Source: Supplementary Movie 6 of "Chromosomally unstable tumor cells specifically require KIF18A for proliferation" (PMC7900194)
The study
The authors deplete kinesin motor proteins with siRNA in chromosomally unstable tumour cell lines and in near-diploid cell lines, then follow growth, mitosis and spindle structure. KIF18A is a kinesin that limits the growth of spindle microtubules.

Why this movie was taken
It belongs to a test combining KIF18A depletion with a second change to microtubule dynamics. The cells are living human MDA-MB-231 cells (triple-negative breast cancer) treated with KIF18A siRNA and 500 nM UMK57, a small molecule that raises the activity of the microtubule-depolymerising kinesin MCAK/KIF2C. The comparison conditions (control siRNA, or DMSO in place of UMK57) are not in this file. Single panel, greyscale: brightness is siR-tubulin, a live dye for microtubules. Fluorescence microscopy with a 40x objective, one image every 2 min; the file has 428 frames, so about 14 h if every time point is kept. No clock or scale bar is seen in the first and last frames.

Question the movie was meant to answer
How do the microtubules and the spindle behave over time when a cell with this combined treatment goes through mitosis?

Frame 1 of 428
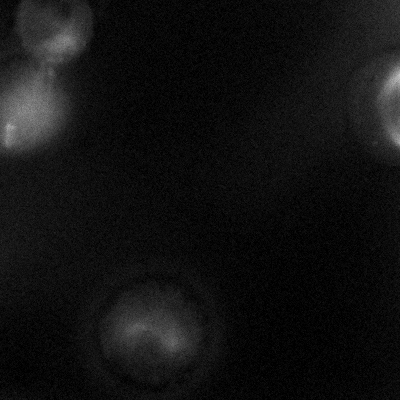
A dividing cell rebuilds its microtubules into a bipolar spindle: two centrosomes anchor minus ends, while dynamic plus ends capture kinetochores and align chromosomes until the spindle checkpoint is satisfied. KIF18A normally accumulates at kinetochore-microtubule plus ends and damps their growth, whereas MCAK strips tubulin from microtubule ends. These MDA-MB-231 cells, a chromosomally unstable line, have been depleted of KIF18A and given UMK57 to raise MCAK activity. The test is whether extra depolymerisation worsens the loss of KIF18A or offsets it, seen in whether the spindle stays bipolar, keeps its poles intact and reaches anaphase.

siR-tubulin reports polymer, not chromosomes, so alignment can only be inferred. At the start, the few cells in view are rounded and sparse. The lower cell holds two dim, diffuse microtubule concentrations joined by an arch over a darker region. A control-siRNA cell in a companion movie looks much like this minutes before its spindle assembles, so late prophase, with separating centrosomes over the nucleus, is the likeliest stage. The cell at the right margin has a bowed, dense microtubule band set well inside its cortex. This is probably one side of a spindle cut off by the field edge, though its poles cannot be judged. Of the two touching cells at upper left, one gathers microtubules to one side, and the other carries a short bright bundle in diffuse signal. No cell shows an unambiguous bipolar spindle yet.

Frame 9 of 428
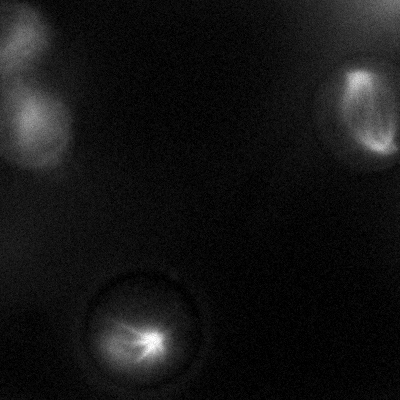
The lower cell enters mitosis and builds a robust spindle pole, so raised MCAK activity has not prevented microtubule nucleation or bundling. Between 2 and 6 min its two diffuse concentrations give way to one intense focus, and its brightest microtubule signal nearly triples. A control-siRNA cell in a companion movie brightens as fast when its spindle assembles, so this looks like normal mitotic entry, although a focus change probably hides the second concentration. Thick fibres then sharpen into a fan on one side, probably as kinetochore and bridging microtubules bundle. The fan ends in blurred signal, so this is more likely a bipolar spindle tilted out of focus than a monopolar one, but a second pole is not resolved.

The right-hand cell, now more fully in view, holds a bipolar spindle with bowed outer fibres and a sparser middle; one pole is still blunt, the other tapers. The spindle spans roughly four fifths of the cell. KIF18A loss lengthens spindles in this cell line (PMC10896213), but the control metaphase fills nearly the same fraction of its cell, so no lengthening can be claimed here. Neither cell shows anaphase. The upper-left pair is joined for a few minutes by a narrow microtubule-filled neck, as an intercellular bridge between recently divided sisters would look, before drifting and blurring.

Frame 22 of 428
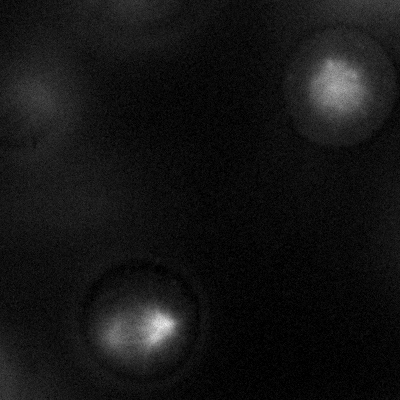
Both spindles persist through these 26 min without visible anaphase or furrowing, so the cells are probably still held by the spindle checkpoint, though that is not yet an unusual delay. The lower cell now resolves a second, weaker pole opposite the bright one, with fibres converging from both sides on a sparser middle where chromosomes probably lie. This supports the tilted bipolar reading over a monopolar one, and the poles do not move clearly apart.

The right-hand cell first displays a clear bipolar spindle, its bowed fibres tapering toward both poles. Its far pole then blurs over about 12 min, and the spindle gradually becomes a compact, roughly round mass within a still-round cell. The spindle has most likely turned its axis toward the viewer, as cortical dynein pulling on astral microtubules can do, or the whole cell rolled. Collapse toward a monopole through excess depolymerisation would look similar; a second pole reappearing would exclude it. The upper-left pair is no longer clear enough to follow.

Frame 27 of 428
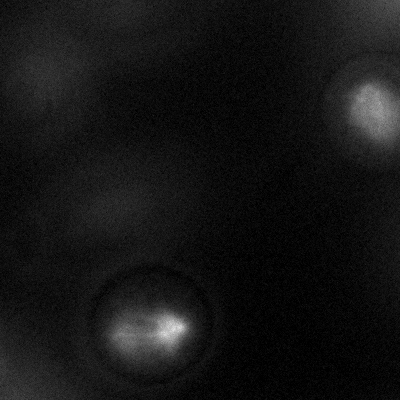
The lower cell keeps its spindle bipolar through 52 min of recording, so the combined treatment has not disassembled it or split its poles. Bowed outer fibres link the two poles around a sparser middle, where chromosomes probably sit. By the current frame a thin straight bundle also runs between the two halves, probably an antiparallel bridging fibre of the kind PRC1 crosslinks in other cells. An early anaphase midzone could look similar, but the poles do not move apart clearly beyond frame-to-frame variation and no furrow forms. The bundle may simply have come into focus, and the checkpoint probably still holds the cell.

The right-hand cell's spindle passes from a round, ragged-edged mass with faint radiating fibres to an oval over the last few frames, as the whole cell drifts toward the field edge. That fits a loosely attached cell rolling and tipping its spindle partly back, and weakens the collapse reading. Without two resolved poles, a monopole is not excluded.

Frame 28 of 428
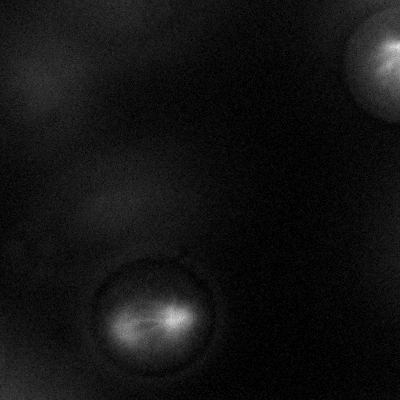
The right-hand cell moves as a whole, by roughly a third to half of its own diameter within 2 min, and much of it now lies outside the field. The lower cell shifts far less, so stage drift alone cannot explain this. A rounded mitotic cell with weak substrate attachment, pushed or rolling, is the likeliest cause. Its microtubules now appear as a bright focus with thick fibres fanning away, where a smooth oval lay before. A new viewing angle or focal plane explains so abrupt a change better than spindle rebuilding. The focus is probably a pole, which supports intact microtubule anchoring, but the field edge hides any partner, so bipolarity stays unsettled.

The lower cell remains bipolar, with little change in pole spacing and no furrow. Its single midline bundle now appears as fine fibres bordering a small dark gap, and the weaker half looks more even. Slight spindle tilting could produce both, so there is still no sign of anaphase.

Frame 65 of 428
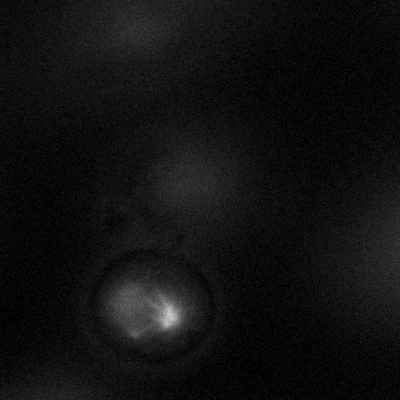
The lower cell is still in mitosis after about 128 min, with no furrow or clear anaphase. In a companion movie a control-siRNA cell carrying the same dye reaches anaphase about 90 min after its spindle assembles, so this cell is now late. The checkpoint is probably held active by unstable or unaligned kinetochore attachments; the docetaxel-based siR-tubulin dye and repeated imaging could contribute, but did not block that control division.

Its spindle starts this interval as a symmetric barrel with an open middle, then becomes lopsided. By about 90 min the strong pole has moved inward and spread sideways into a short bar across the spindle axis, with astral fibres reaching toward the near cortex. The opposite half spreads into a diffuse dome with no sharp pole. Tilting of the axis is the simplest cause, but weakening of the dome's pole and broadening of the strong one are possible. By the current frame the strong pole is elongated, and a small new focus has sat at the dome's lower edge for several minutes. This may be the second pole returning or a pole fragment, as reported after KIF18A inhibition in other chromosomally unstable cells (PMC10824666); persistence would help decide.

The right-hand cell has left the field, its outcome unknown.

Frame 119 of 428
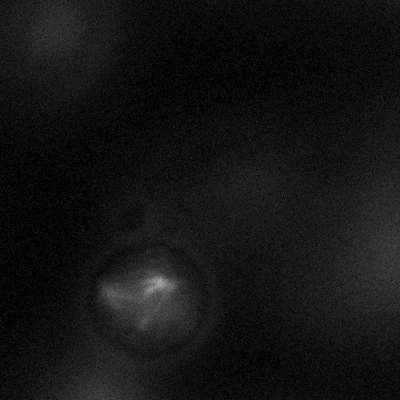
The lower cell's spindle loses its bipolar order and becomes multipolar, most likely tripolar, while the cell stays round and unfurrowed almost 4 h into recording. The small focus first draws toward the strong pole until, at about 2.4 h, the two mark the ends of a short bright bar. It then swings away. By frame 92 a thin bundle links it to the strong pole across about 60% of the cell's diameter, roughly a spindle length. Their original partner stays as a diffuse lobe on the left. Microtubules finally converge on three sites: the brightest focus, the left cortex and a weaker one below. The extra focus, recurring for nearly 2 h beside both original poles, makes the tilt I favoured at frame 65 an insufficient explanation.

This looks like pole splitting followed by separation, although the moment of splitting is not resolved because the focus was first seen apart from the strong pole. Without KIF18A, poorly restrained kinetochore microtubules may load the poles unevenly and fragment them; raised MCAK activity has not prevented this here. Long arrest alone fragments centrosomes and disengages centrioles in other cells (PMC5474744), and cohesion fatigue or extra centrosomes declustering could also contribute. Without a centriole marker, these cannot be separated. The missing furrow suggests the checkpoint still holds.

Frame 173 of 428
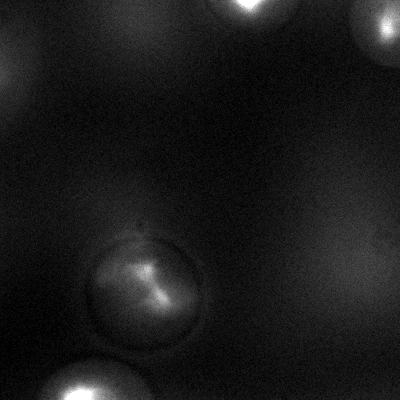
The lower cell stays in mitosis, still round and unfurrowed about 5.7 h into recording, while its multipolar spindle keeps remodelling. Three arms of microtubules become distinct early in the interval, each ending near a different part of the cortex, which strengthens the tripolar reading. Two poles then dominate, joined by a long, nearly straight bundle across the cell as the third fades. This axis later curves and shortens, leaving two compact foci linked by a thick bundle, with a faint arm still extending to one side.

Poles drawing together argue against anaphase elongation. Minus-end motors such as KIFC1 may be clustering them, or raised MCAK activity may be shortening their fibres. Tilting could also foreshorten the axis and hide the third pole, so a return to bipolarity is not established.

Rounded cells with intense microtubule concentrations enter at the field edges. They are probably mitotic, but their spindles are too cropped or saturated to classify.

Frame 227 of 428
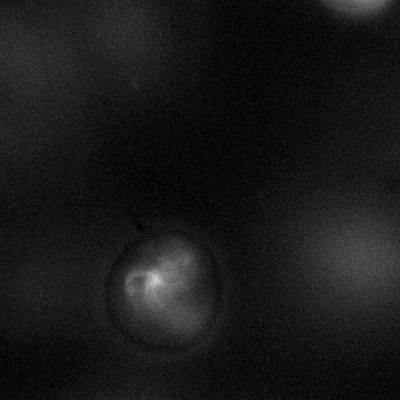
The lower cell's spindle proves to have at least four microtubule-organising sites, so the approach of two poles I noted at frame 173 was not a return to bipolarity. The linking bundle lengthens again and bows, and by frame 191 separate foci sit on both flanks of it. By frame 218 three arms reach toward the cortex from a central focus, as a roughly tetrahedral spindle would look with one pole facing the viewer. The extra foci could be acentriolar pole fragments or unclustered centrosomes, and their persistence suggests that minus-end clustering is failing.

In the last 18 min the arms blur into broad lobes, leaving one bright focus beside a small microtubule ring around a dark core, possibly fibres enclosing chromosomes or a vesicle. Rolling or defocus is the simplest explanation; spindle disassembly during mitotic slippage is possible, but needs flattening or nuclear re-formation to support it. About 7.5 h in, the cell is still round and unfurrowed, so probably still arrested.

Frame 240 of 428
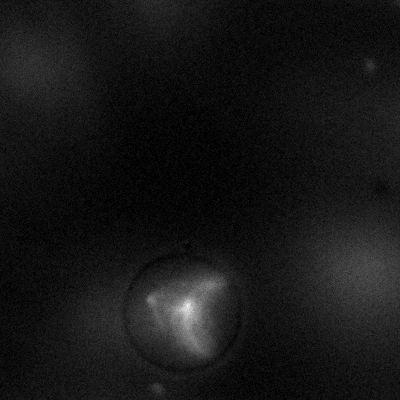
The lower cell still maintains a multipolar spindle about 8 h into recording, so the blurred lobes at frame 227 were mostly a focus or tilt effect, and the slippage reading weakens. Within 4 min one lobe sharpens into a tapered arm with a small focus near its tip. The opposite arm stays diffuse until the last few frames, then resolves into a curved bundle reaching toward the cortex. Both meet at a bright central focus, again fitting a roughly tetrahedral spindle with one pole toward the viewer.

The small ring opens into a hook, then a pair of spots, and finally a compact focus trailing a faint fibre. This suggests that the ring was microtubules looping between neighbouring organising sites rather than a vesicle wall. The paired spots may be pole fragments drawn together by minus-end motors, although rotation could superimpose them. Microtubules therefore keep bundling despite raised MCAK activity, but bipolarity is not restored. The cell remains round and unfurrowed, so it is probably still arrested.

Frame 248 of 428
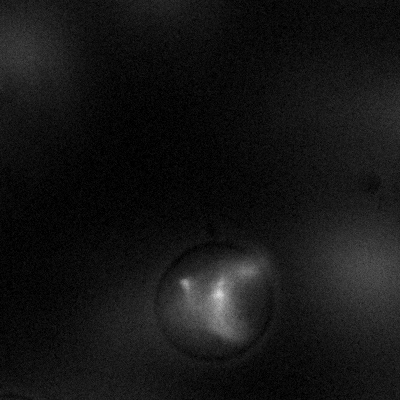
The lower cell holds its multipolar spindle in a nearly fixed arrangement about 8.2 h into recording, so its poles are neither clustering into two nor being driven apart as in anaphase. The cell drifts by roughly a third of its diameter over 16 min, and its four microtubule-organising sites travel with it at similar spacing, which suggests that they are mechanically coupled through one array.

The small side focus stretches briefly, then compacts again with its faint fibre still attached. Its persistence supports a real organising site, either a pole fragment or a centrosome, but gives no added support to the clustering I suggested at frame 240. The central focus elongates and ends with a short spur, while one arm ends in a brighter lobe reaching the cortex, its link to the centre thinner. Remodelling of bundles or slight tilting could cause either change. The cell stays round and unfurrowed, so the checkpoint probably still holds.

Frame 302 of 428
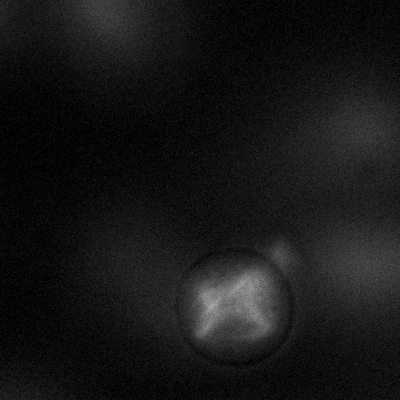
The lower cell remains in mitosis about 10 h into recording, and its multipolar spindle keeps at least four arms without resolving into two poles or entering anaphase. Over the first 36 min, diffuse lobes sharpen into three slender arms reaching toward the cortex, and then a fuller fourth arm completes a cross. Such long, dense bundles show that raised MCAK activity still permits extensive polymer. The arms meet at a junction whose bright spot comes and goes, so the central focus I read as a pole facing the viewer may instead be overlapping bundles.

The cross then blurs into separate patches before a broader, dimmer four-cornered array appears. Cell rolling or a focus shift probably explains much of this, though looser bundling is possible. A small microtubule-dye-positive body appears intermittently beside the cortex, perhaps a bleb or an attached fragment. The cell itself stays smooth, round and unfurrowed, which favours continued arrest over slippage or overt apoptosis.

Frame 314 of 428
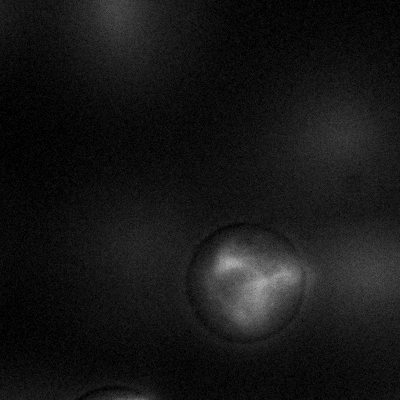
The lower cell turns as a unit while still arrested in mitosis about 10.4 h into recording. Its spindle arms and the small dye-positive body beside its cortex both rotate clockwise by roughly 45° over 24 min. This co-rotation suggests that the body is attached to the cell, and it favours whole-cell rolling over cortical dynein turning the spindle inside a stationary cell.

The blurred array sharpens within 4 min into four distinct arms, so the dimming at frame 302 was mostly focus or tilt, not lasting loss of bundles. A faint fibre then briefly spans two neighbouring arm tips. Later the left arm shortens toward its upper neighbour, leaving three visible arms: one with a compact focus, one reaching the cortex, and a broad, diffuse one. Two poles may have been drawn together by minus-end motors, but continued rolling could superimpose them, so reduction to a tripolar spindle is not established. The cell forms no furrow and stays round.

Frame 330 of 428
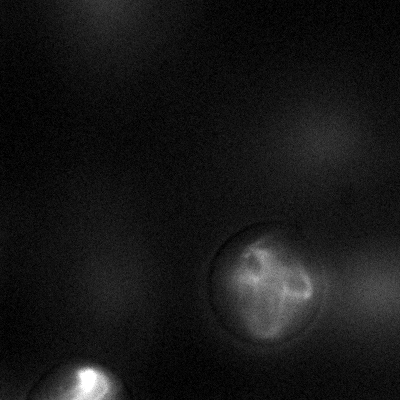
The lower cell's three spindle arms splay into lobes edged by curved bundles, so its poles lose focus about 11 h into recording, although the array keeps the same three-armed plan. Within 6 min the discrete arms merge into a diffuse mass, with one focus persisting near the cortex. From about 20 min, curved bundles sharpen. That focus becomes a cup and then a widening loop, another loop forms in the upper lobe, and fibres outline the lower lobe around a dim patch.

Fibres arching between neighbouring organising sites, around chromosomes or vesicles, are the simplest explanation, because each loop lies in a lobe where an arm already was and the cell is still round and unfurrowed. Microtubules draped around several re-forming nuclei would also look like this, as when long-arrested cells lose cyclin B and slip out into a multinucleate state. However, a single ring at frame 227 soon opened. Sharper focus accounts for some of the detail. Without a DNA marker, slippage remains a guess; lasting loops and flattening would support it.

Another rounded cell with an intense microtubule focus enters, too cropped to stage.

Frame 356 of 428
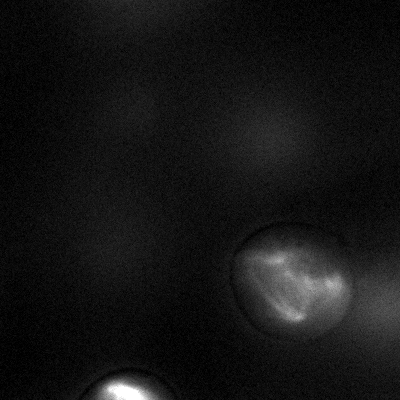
The lower cell returns to bundles converging on discrete foci, so the loops I offered at frame 330 as a hint of slippage did not last, and that reading weakens. Within 8 min the upper loop is lost and the one near the cortex narrows into a small wedge. For roughly the next 35 min the microtubules form a diffuse, bent mass, with one focus brightening near the right cortex. By the current frame a straight bundle ends in a sharp lower focus, another focus sits at the upper left with fine fibres reaching the cortex, and the right-hand focus persists.

At least three organising sites are therefore visible, most simply a still-multipolar spindle. A fourth may be out of focus, since cell rolling probably explains part of the blurring and sharpening. About 11.8 h in, the cell is slightly oval but neither flattened nor furrowed, so it is probably still arrested, although microtubules alone cannot exclude slippage.

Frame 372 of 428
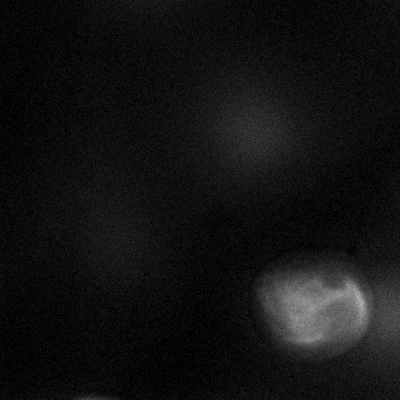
The lower cell again loses discrete spindle arms, and its microtubules spread through more of the cell about 12.4 h into recording. The upper-left organising site first swings inward over about 10 min, then disperses into a diffuse mass; a small spot there appears only briefly. The lower focus broadens into a shallow arc. The right focus is the most durable, sharpening into a wedge before its fibres divide into an inward bundle and a band following the cortex, around a darker rounded area.

Loss of pole focusing, or mitotic slippage with microtubules wrapping a re-forming nucleus, could explain this. Similar loops at frame 330 did not last, however, and the blurred cell outline suggests that rolling or defocus contributes. The notch between the upper mass and the right wedge lies within the microtubule array, while the faint cell edge continues outside it, so it is not evidence of a cleavage furrow. Without flattening or division, continued arrest remains likely but less secure.

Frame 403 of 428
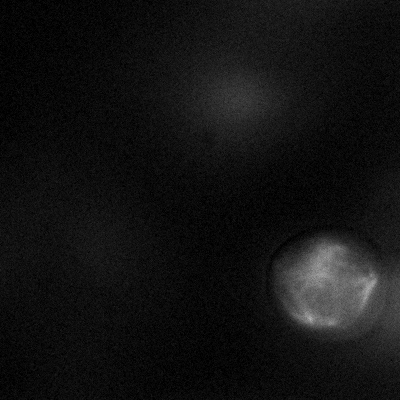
The lower cell still concentrates microtubules at separate sites near its cortex about 13.4 h into recording, and it becomes rounder rather than flattening, which favours continued arrest over the slippage I left open at frame 372. For some 20 min early on, fibres again reach the upper-left cortex, and with the right and lower sites they give the array a roughly triangular outline. The right-hand wedge narrows into a straight bundle along the cortex, then ends in a sharp tip with fibres diverging from it. The lower arc gathers into a bright focus over roughly 40 min, then broadens again, keeping only a small bright spot; loss of pole focusing or a pole tipping out of view could both explain this. The upper-left corner meanwhile fades, and an upper lobe forms late and reaches toward the opposite cortex, perhaps the same site turned back into view.

These three sites fit a spread, poorly focused multipolar spindle, although the dimmer rounded area above the lower arc could still be chromosomes or a re-forming nucleus. A concavity between the right and lower sites lies inside a continuous cell edge, so no furrow has formed.

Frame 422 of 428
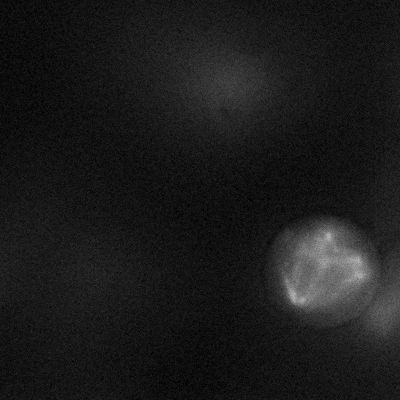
The lower cell refocuses its spindle into three clear poles about 14 h into recording, so it still assembles a mitotic array and has not visibly divided or slipped out of mitosis. Within 12 min the broad lower arc gathers into a sharp focus with fibres opening in a V, and the upper lobe later narrows to a short bundle ending in a small spot. The right pole sends one bundle inward and another toward the lower pole, giving a roughly triangular, tripolar spindle. Fibres now converge on a pole beside the dimmer area I thought might be a re-forming nucleus at frame 403, so chromosomes lying between the spindle arms are more likely.

By the current frame the right pole shows two bright spots. This may be further pole fragmentation, as expected if unrestrained kinetochore fibres pull unevenly, but rolling could also bring a hidden pole into view. The cell stays round and unfurrowed, so checkpoint arrest remains the best reading, and raised MCAK activity has not restored bipolarity here.

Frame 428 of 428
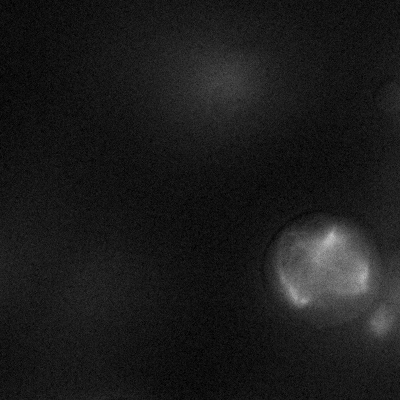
The lower cell ends the recording with its tripolar spindle still in place, more than 14 h after filming began and with no visible anaphase or furrow. Three sites keep their places near the cortex. The upper pole grows from a small spot into a thicker bundle pointing inward. The lower-left pole stays sharply bent, and the right pole slides a little along the cortex.

The right pole's two spots merge within about 4 min into one cortical bar, from whose lower end fibres briefly fan inward. This weakens the fragmentation I suggested at frame 422: minus-end motors may have drawn two foci together, or one elongated pole may have tilted. The long inner bundles blur into diffuse signal, probably through slight rolling.

In this cell, raised MCAK activity was compatible with abundant, dynamic microtubules but not with lasting bipolarity. Prolonged checkpoint arrest remains the best reading, though without a control or DNA marker neither its cause nor UMK57's effect can be assigned.

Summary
In mitosis, motors and centrosomes gather microtubules into two poles, and the spindle checkpoint blocks anaphase until kinetochores are properly attached. KIF18A normally damps kinetochore-microtubule growth, while MCAK strips tubulin from microtubule ends. With KIF18A depleted and MCAK activity raised, the one cell followed throughout entered mitosis in the first minutes, built a strong pole by 6 min and had a resolved bipolar spindle by about 42 min. It became lopsided by 128 min, with a small extra focus that met the strong pole and then swung about a spindle length away by 3 h, leaving three organising sites by about 3.9 h. Two poles approached near 5.7 h, but bipolarity did not hold: at least four sites were evident by 7.5 h and persisted to about 10.4 h. Focused arms then alternated with diffuse masses and transient loops, partly because the cell rolled. Three poles lay near the cortex from about 14 h to the end at 14.2 h. The cell stayed largely round, with no visible anaphase or furrow, so prolonged checkpoint arrest is the likeliest state.

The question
The movie answers partly. In this cell, microtubules remain abundant and keep rebundling, but the spindle progresses from bipolar (frames 22–27) through a lopsided stage (frame 65) to multipolar (frames 119, 240, 302) and ends tripolar (frames 422–428), without visible division. Raised MCAK activity therefore did not secure lasting bipolarity here. The paper's companion movies give single-cell comparisons with the same dye. A control-siRNA cell reaches anaphase about 90 min after its spindle assembles. A cell given KIF18A siRNA alone stays bipolar for about 4 h, has three poles by about 6 h, and is still rounded and multipolar at 13.7 h. The combined treatment thus resembles KIF18A loss alone, and the dye by itself does not block division. One cell per condition cannot show whether UMK57 worsens, relieves or leaves unchanged the effect of KIF18A loss; control siRNA with UMK57 is not shown, and the right-hand cell left before its outcome was known. Without DNA or centriole markers, alignment and the origin of the extra poles are unknown.

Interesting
First, the visible organising sites change from two to at least four, then three. Poles may fragment and recluster, or centrosomes may separate, although rolling can hide poles. KIF18A inhibition fragments centrosomes in other unstable lines (PMC10824666), but mitotic delay alone can do so too (PMC5474744). I am confident of multipolarity, less so of exact numbers. Volumetric imaging of centrin and pericentrin, with KIFC1 inhibition, would distinguish these.

Second, curved bundles briefly enclose dark spaces (frames 227, 330), then foci return. They may surround chromosomes, vesicles or re-forming nuclei; their reversal argues against completed slippage. My confidence in any one identity is low. H2B, a nuclear-envelope marker and a cyclin B1 reporter would test this.

Third, the final poles lie near the cortex, with some fibres following it (frames 403–428). Cortical dynein may be pulling them outward, or overlong fibres may be pushing them there. The positioning is fairly clear, but projection could exaggerate it and the mechanism is a guess. Laser-cutting of fibres or acute dynein–LGN disruption, compared with DMSO and control siRNA, would help.

